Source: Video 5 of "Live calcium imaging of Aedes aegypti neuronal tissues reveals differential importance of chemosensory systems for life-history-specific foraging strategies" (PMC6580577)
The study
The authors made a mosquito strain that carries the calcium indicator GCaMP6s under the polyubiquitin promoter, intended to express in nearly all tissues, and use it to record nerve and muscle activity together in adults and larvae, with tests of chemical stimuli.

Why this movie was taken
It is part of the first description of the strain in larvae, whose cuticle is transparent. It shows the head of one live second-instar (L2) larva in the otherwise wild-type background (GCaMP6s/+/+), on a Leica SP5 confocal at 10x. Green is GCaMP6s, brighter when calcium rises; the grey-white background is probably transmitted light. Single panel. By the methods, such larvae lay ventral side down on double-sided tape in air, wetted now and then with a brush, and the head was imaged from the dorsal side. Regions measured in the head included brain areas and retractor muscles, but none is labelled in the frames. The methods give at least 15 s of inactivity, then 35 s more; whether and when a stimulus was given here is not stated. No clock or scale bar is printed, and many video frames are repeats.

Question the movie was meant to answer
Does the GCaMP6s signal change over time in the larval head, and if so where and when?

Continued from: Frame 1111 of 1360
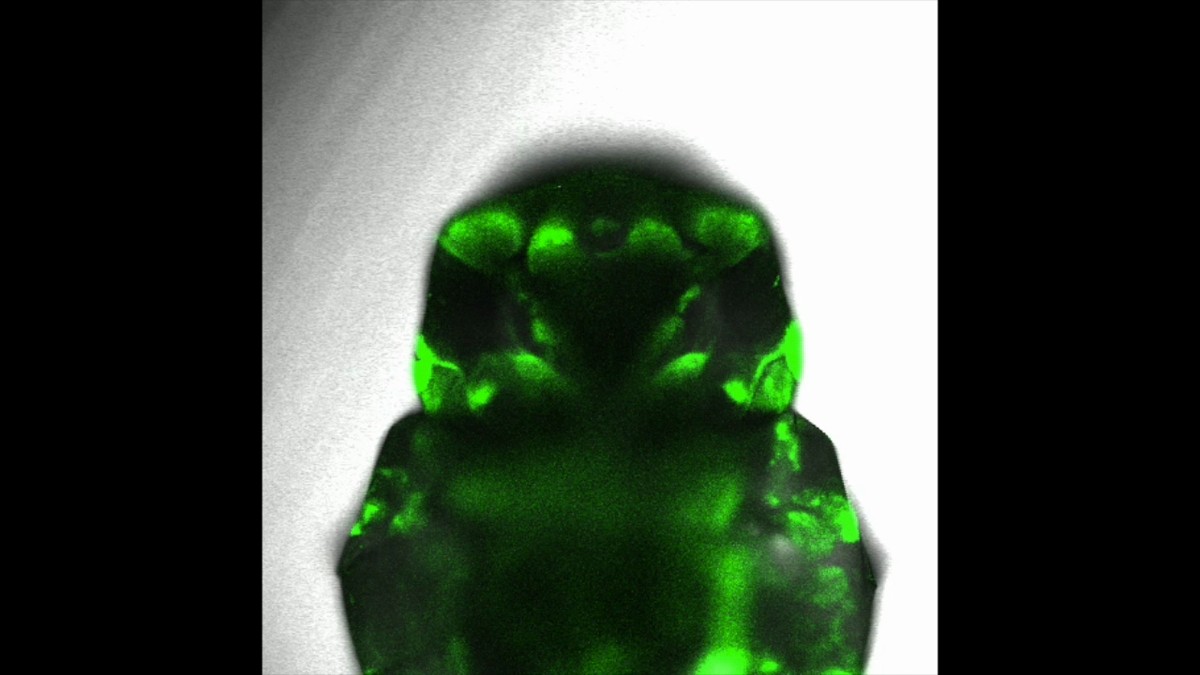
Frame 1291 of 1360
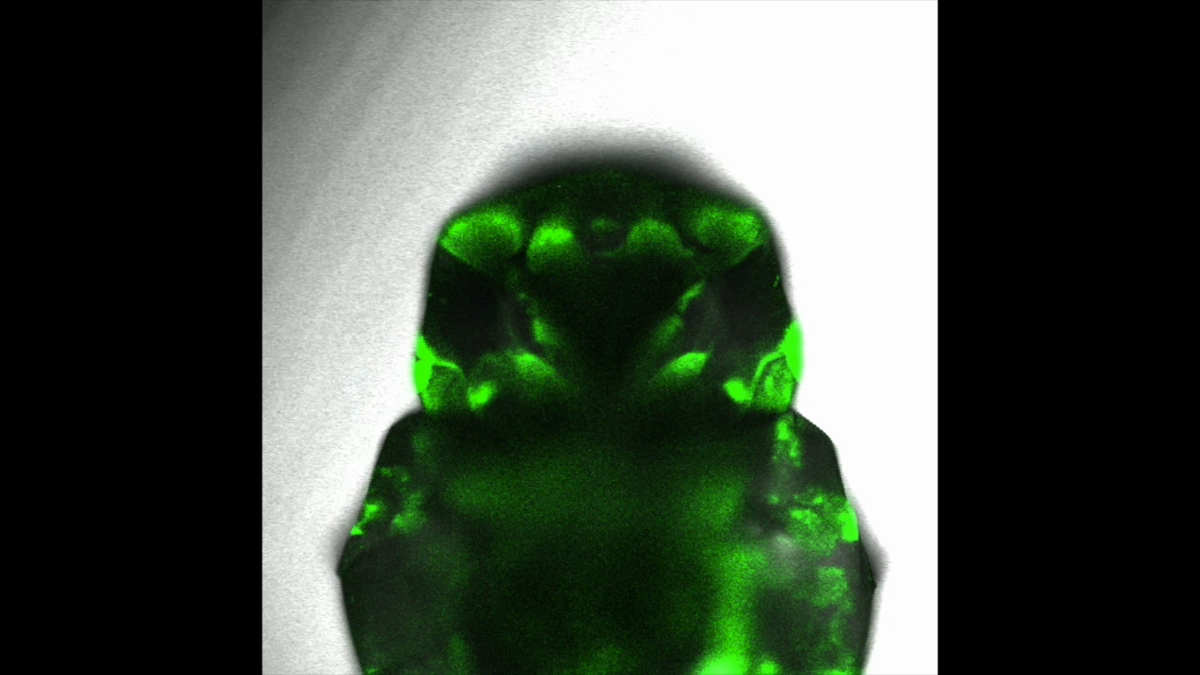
The paired mid-head muscles are driven once more, a sixth visible transient, while the one-sided trunk response recovers only in part. GCaMP6s first fades from the oblique bands until the V is almost gone. Both sides then brighten together to a level matching the strongest earlier transients, and fade smoothly, so there is no sign of weaker drive. It starts eight scans after the fifth, twice the spacing of the three before it, as if one beat had been skipped, though a single gap cannot show that. Less movement accompanies it: the inner front masses barely shift, perhaps because this contraction was over before the line scan reached them. The steady posterior patches and head outline again favour a shared command over a focus shift.

The trunk does not join. The front thoracic patch dims gradually to about its level before this response, probably as calcium returns to the sarcoplasmic reticulum. The band behind it loses only a little from its front part and stays bright at the rear, although the lateral clumps are nearly still. Such persistence is too slow for simple calcium clearance here, so it may reflect continued tone, or tissue left in focus after the body shifted. The front head masses change little, so the larger bout has not resumed.

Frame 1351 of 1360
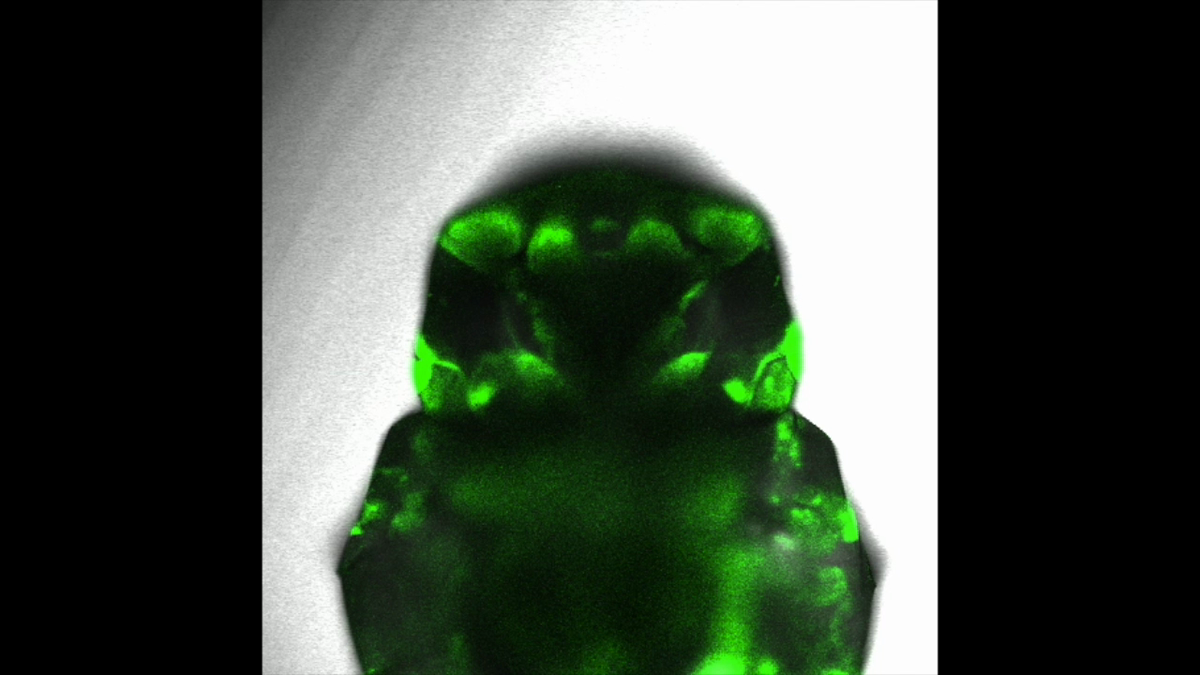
The larva ends the recording in recovery: the paired mid-head muscles relax from their sixth transient, and no seventh is visible. GCaMP6s fades in both oblique bands together until only grainy remnants remain beside the thin strands, which probably reflects calcium uptake into the sarcoplasmic reticulum blurred by the sensor's slow decay. The posterior patches and head outline stay steady, so a general loss of signal is unlikely.

The one-sided trunk muscles show little further change. The front thoracic patch is back near the level it had at the start, when that side was already the brighter one. The band behind it remains about twice as bright as at the start, and the patch farther back is still partly saturated. Either tone persists there or the trunk has come to rest in a slightly different position.

Across the movie, calcium therefore changes in distinct muscle groups: brief, paired mid-head events recur, while the front-head and trunk responses are larger and sometimes one-sided. No clear brain response can be identified, and without a marked stimulus the cause of these bouts remains unknown.

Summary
In this larva, motor neurons probably excite muscle groups of the head and trunk. GCaMP6s reports the calcium rise that triggers contraction, and then its slow clearance. No clock is printed, so times are frame numbers; a new scan appears only about every 23 frames.

- Paired mid-head muscles: six visible transients of similar strength, always on both sides together, beginning by 172 and at 244, 829, 922, 1015 and 1204. The third to fifth are evenly spaced (93 frames). In several, the bands swing inward and the inner front masses slide forward for one scan, while the calcium signal lasts four or more.
- Large bout: thoracic muscles and rear head corners brighten at 454, and the inner front bands, a midline spot and one outer front mass by 478. The front of the head was probably scanned just before onset at 454, so which came first is unknown. The response grew until 526 and declined from 547; some signal remained in the front head and rear corners at 829.
- Late trunk response: a longitudinal band on one side brightened slowly from about 712, then jumped at 994 with a shift toward the midline. The front patch joined at 1015 and was back near rest by 1351; the band was not.

Movement probably added to the thoracic changes.

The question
Yes, GCaMP6s changes over time in the larval head. The movie answers where and when only partly. Compared with rest (frame 1), the front bands, midline spot, one outer mass and rear corners are far brighter at 526 and have largely returned by 1351. The mid-head V is clear at 172, 829, 1015 and 1204, and nearly absent at 451 and 1351. Steady posterior patches and head outlines make a whole-head focus shift or bleaching unlikely.

Muscle identities are inferred, saturation hides true peaks, and repeated frames limit timing. No brain response could be identified. No stimulus is marked, but the large bout begins after about 20 scans, and so do the large responses in the whole-larva movie and the adult mouthpart movie of the same paper. That coincidence suggests a timed stimulus for the large bout. The adult antenna movie has its largest changes at other times, so this stays a guess. The first two mid-head transients came earlier and may be spontaneous.

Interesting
1. The mid-head pair was silent during the large bout, yet fired with one-sided trunk muscle at 1015. It had already been quiet since its second transient, so suppression by a struggle command is only one possibility; intermittent bouts could give the same gap. Confidence is low, from one bout. Test: record many bouts with timed touch, and record the motor nerves.

2. One outer front mass saturated while its partner rose only modestly, opposite the initially stronger thoracic band. This could be a crossed head–trunk pattern, such as turning. The head asymmetry is clear, but its link to the trunk is uncertain. Test: volumetric imaging with a calcium-insensitive reference marker, scoring bend direction in many larvae.

3. Several muscles clear their signal at a similar rate. Where it is not saturated, GCaMP6s halves in about 35 to 55 frames in the mid-head pair, a thoracic patch, the dim outer mass and the rear of one inner front band. The seemingly slow recovery of the front head is therefore partly saturation hiding the early decay. The other inner band falls more slowly, with brief rebounds, so its drive may have lasted longer. The shared rate could be the sensor's own or that of calcium reuptake. Test: image at lower gain with a faster indicator, and partly block SERCA, the calcium reuptake pump.

